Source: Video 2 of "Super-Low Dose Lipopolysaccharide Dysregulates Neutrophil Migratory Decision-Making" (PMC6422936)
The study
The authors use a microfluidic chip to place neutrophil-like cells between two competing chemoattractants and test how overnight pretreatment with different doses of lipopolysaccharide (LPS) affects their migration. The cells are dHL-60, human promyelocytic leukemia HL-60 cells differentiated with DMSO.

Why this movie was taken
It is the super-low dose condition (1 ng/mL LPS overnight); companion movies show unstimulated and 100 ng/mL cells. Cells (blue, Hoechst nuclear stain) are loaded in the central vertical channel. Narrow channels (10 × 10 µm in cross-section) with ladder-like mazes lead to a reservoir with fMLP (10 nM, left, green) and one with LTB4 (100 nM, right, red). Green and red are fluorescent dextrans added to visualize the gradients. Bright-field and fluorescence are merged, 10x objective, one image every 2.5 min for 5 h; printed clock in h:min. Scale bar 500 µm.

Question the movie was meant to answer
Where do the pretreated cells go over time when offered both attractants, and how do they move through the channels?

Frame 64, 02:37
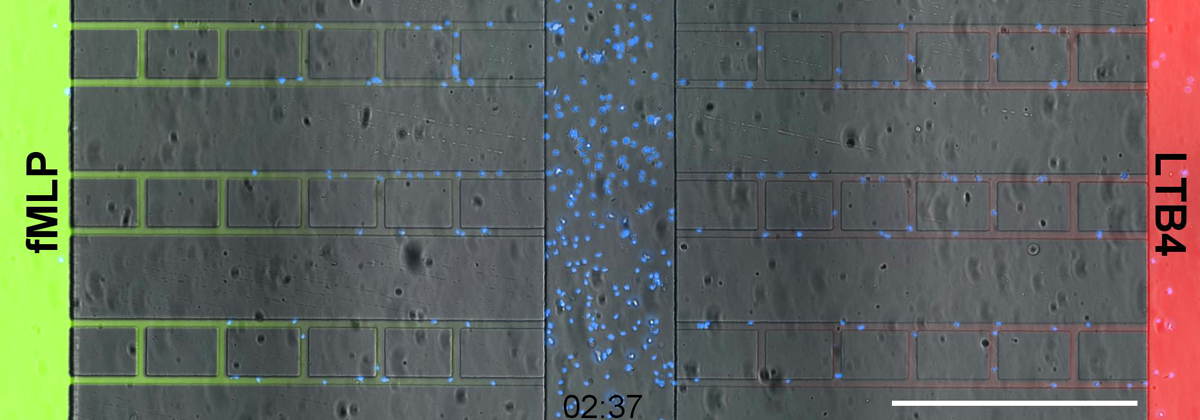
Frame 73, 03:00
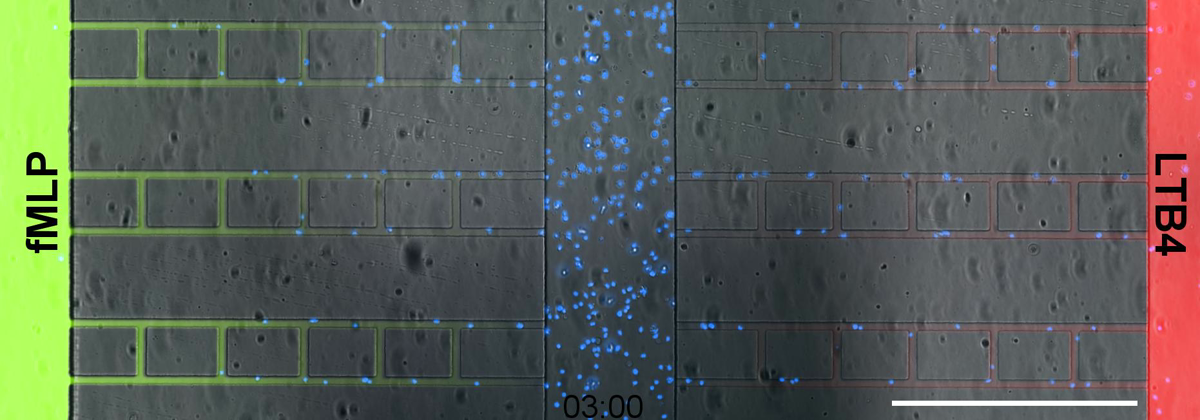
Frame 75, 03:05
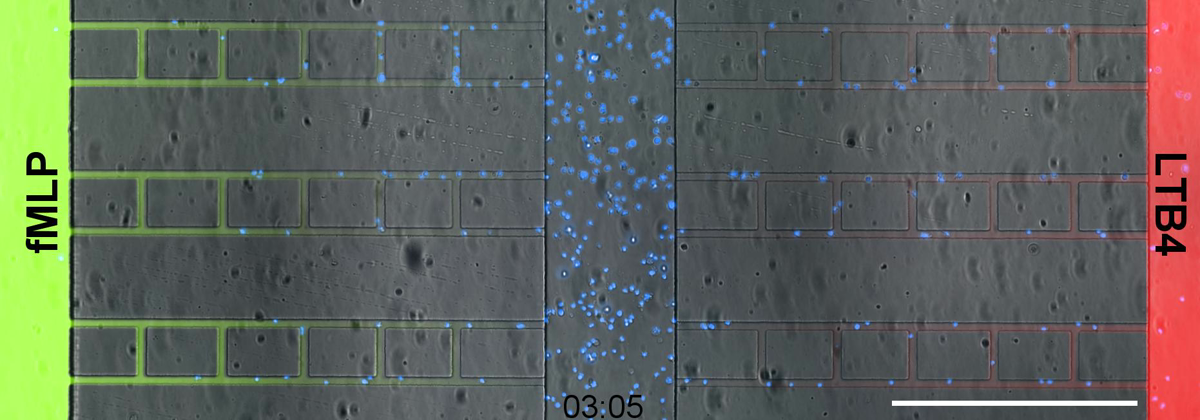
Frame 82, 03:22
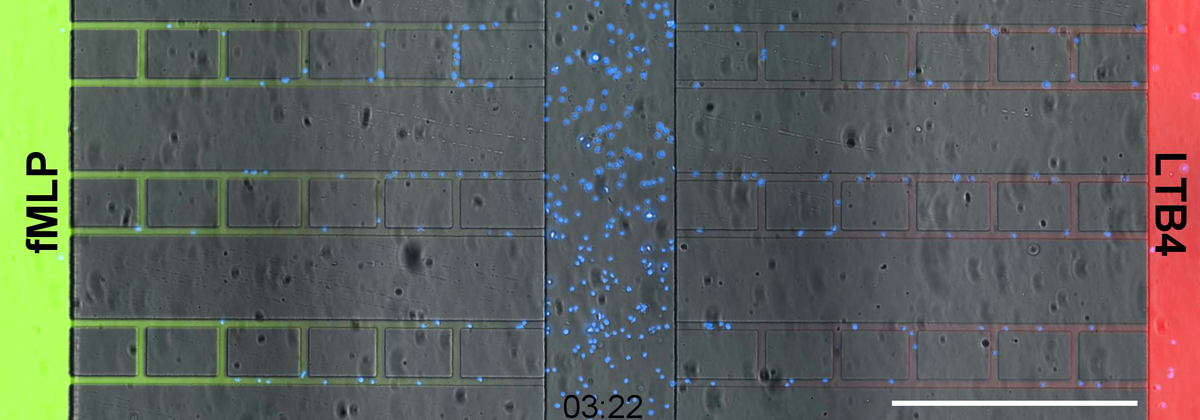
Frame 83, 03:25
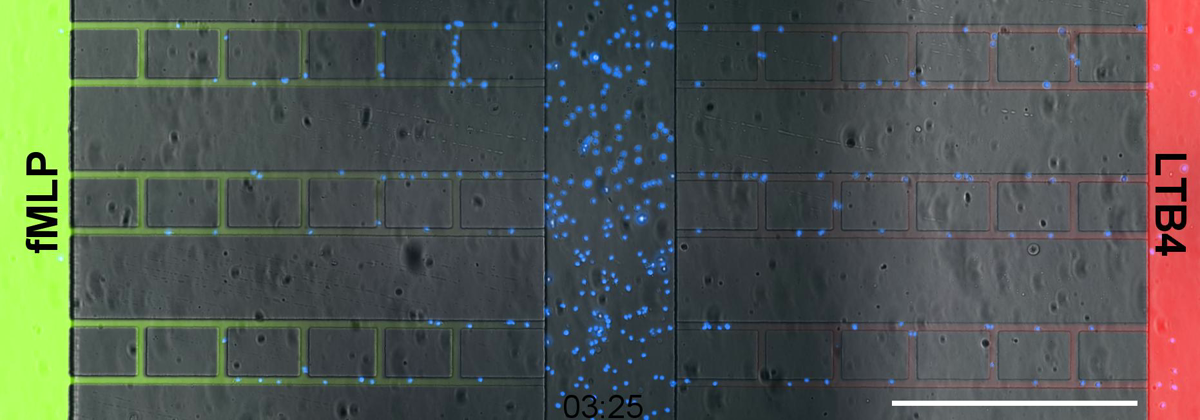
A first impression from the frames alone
The innermost upper-rail cells park about two hours before the population arrests, and may plug the rail. Seen: nuclei keep almost the same places in this rail from about 02:32-02:37 to 05:00. The innermost holds within a few micrometres, and the next creeps only about 10-15 µm toward the centre until the two nearly touch. Over the same period a cell on the other rail of this ladder runs near 23 µm/min (03:05-03:15). The notes report the hold at single times (03:00, 03:25, 04:25) but do not link it into one long arrest. Inference: these are probably the same cells, switched off individually (death, firm adhesion or a non-polar state) rather than slowed with the population. In a 10 x 10 µm channel they could block entrants and disturb the local gradient, so some apparent loss of fMLP guidance could be traffic.

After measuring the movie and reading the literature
A stopped cell lets some others squeeze past
One cell near a lane entrance stops for hours, starting about an hour and a half earlier than first reported; at least three cells squeezed past it while two hesitated or turned back, so it does not seal the lane, although a later blockage by several cells was never put to the test.

Near the mouth of the middle ladder's upper fMLP rail, a few cells stop and stay stopped. The first reader put this at 02:32, about two hours before the rest, and suggested that they might plug the rail.

Limits first. The movie has no viability, adhesion or gradient readout, so why cells stop is untested. Encounters were scored at one parked cell, by eye, not across all rails.

The hold is real for one cell. The innermost nucleus stays about 92 µm inside the mouth with a spread under 1 µm from frame 58 to the end. But it was already there by about frame 21-31, near 01:00. The second cell was not parked at 02:32: it moved about 35 µm outward, came back 17-20 µm, and settled near 04:00. The fast contrast cell is confirmed at 23 µm/min. Population motion fades gradually from about frame 60, with parked cells in six of six fMLP rails.

Does the parked cell block? Of five scored encounters from the mouth side after it parked, three ended in an inward pass and two in a back-off. In frame 57 a nucleus lies beside it in the lower half of the rail. I earlier said passing went both ways; outward passes are not secure and I withdraw that. The wall lines are about 17 µm apart, probably leaving room for two cells. One later entrant passes a near-stationary cell in another rail, and in unstimulated Video 1 at least three cells cross a parked one. So one cell does not seal a rail, though it may slow others.

Against this reading, cells also turn back: once near a parked cell at a junction, and once at a parked pair on the LTB4 side. No cell entered the stretch inside the mouth after frame 57. Tracked entries here fell from 6 to 0, against 13 to 8 in the other five fMLP rails, a steeper fall but not significant (one-sided p=0.09). Entry fell in 41 of 48 rails over four movies, was unchanged in 4 and rose in 3, so a chip-wide decline is enough. A late plug by two cells or a mouth cell remains possible, but formed after entry had stopped.

The source paper, with all figures and both supplementary images opened, does not report parked cells. Arrest of dHL-60 cells in channels is published (PMC7804120), as is obstruction by moving neutrophils in narrower channels (PMC7220926). What is left as new is a small count at one cell: an ordinary observation with corrected timing.

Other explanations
1. P1 alone seals the rail. For: no entries after frame 57; 2 back-offs. Against: 3 inward passes while it was parked; 6 tracked entries in the rail before frame 62; at least 3 crossings past a parked cell in Video 1. About 3%.

2. A pair of parked cells or a cell at the mouth closes the rail late. For: P2 lies lower than P1 (y 175.4 versus 172.3) after about frame 97; a nucleus sits at the mouth from about frame 68; 1 turn-back at a parked pair on the LTB4 side; mouth cells also sit at some Video 3 rails. Against: entries here had ceased by frame 57, before either arrangement, and in Video 3 rail 3 by about frame 45, before its mouth cell at about frame 68. No cell arrived to test it. About 15% as a contributor to the lasting absence of entries.

3. P1 is dead. For: long immobility. Against: integrated blue signal (2420-2800) and peak (108-118) stay steady after frame 58. No dye; about 15%, compatible with the main explanation.

4. Artefact (drift, speck, repeated frames). Against: neighbours move and edge drift is about 0.6 px. Below 3%.

5. Parked cells disturb the gradient and so cause loss of fMLP guidance. Not measurable here. Parking and falling entry also occur in Video 7 without attractant (65 to 23 tracked entries, both sides), so a gradient effect is not needed. About 5%.

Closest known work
PMC7804120 (opened), nearest: dHL-60 in tapered channels, with Arrest as a named pattern in Hoechst kymographs; 18.5% of DMSO-differentiated cells arrest in fMLP. Same: cell type, attractant, label, individual arrest. Differs: narrower tapered channels, no LPS, no passing counts in the passages read.

PMC7220926 (opened): moving neutrophils can obstruct small channels, raise hydraulic resistance and alter gradients for followers. Same: the traffic idea. Differs: moving primary neutrophils, 5 × 5 and 10 × 5 µm channels, measured effect.

PMC5507070 (opened): recruitment plateaus at about 1.5 h despite persistent gradients. Same: global fall in entry. Differs: primary cells, reservoir array.

PMC5789854 (opened by keyword): distance to final stop in neutrophil mazes. PMC4260850 (opened by keyword): oscillation in channels.

Left as new: only a small descriptive count, 3 passes and 2 back-offs at one parked cell.

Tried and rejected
Drift as the cause of holding: rejected (about 0.6 px). Passing in both directions at P1: withdrawn, since outward passes after frame 31 are not secure. The late top-lower pass is at a junction and counted as weak. Entry counts come from an automatic gate that loses links in crowds; I use them for direction and checked P1 encounters by eye, unblinded, at 2.5 min sampling. P1 and P2 traces merge before about frame 21 and are not used there. The parking census misses cells jostled by passers (Video 1 rail 1). Rail-specific fall in entry: tested, not significant (one-sided p=0.09). Not run: full encounter census in all rails; viability, adhesion and gradient tests are impossible here.

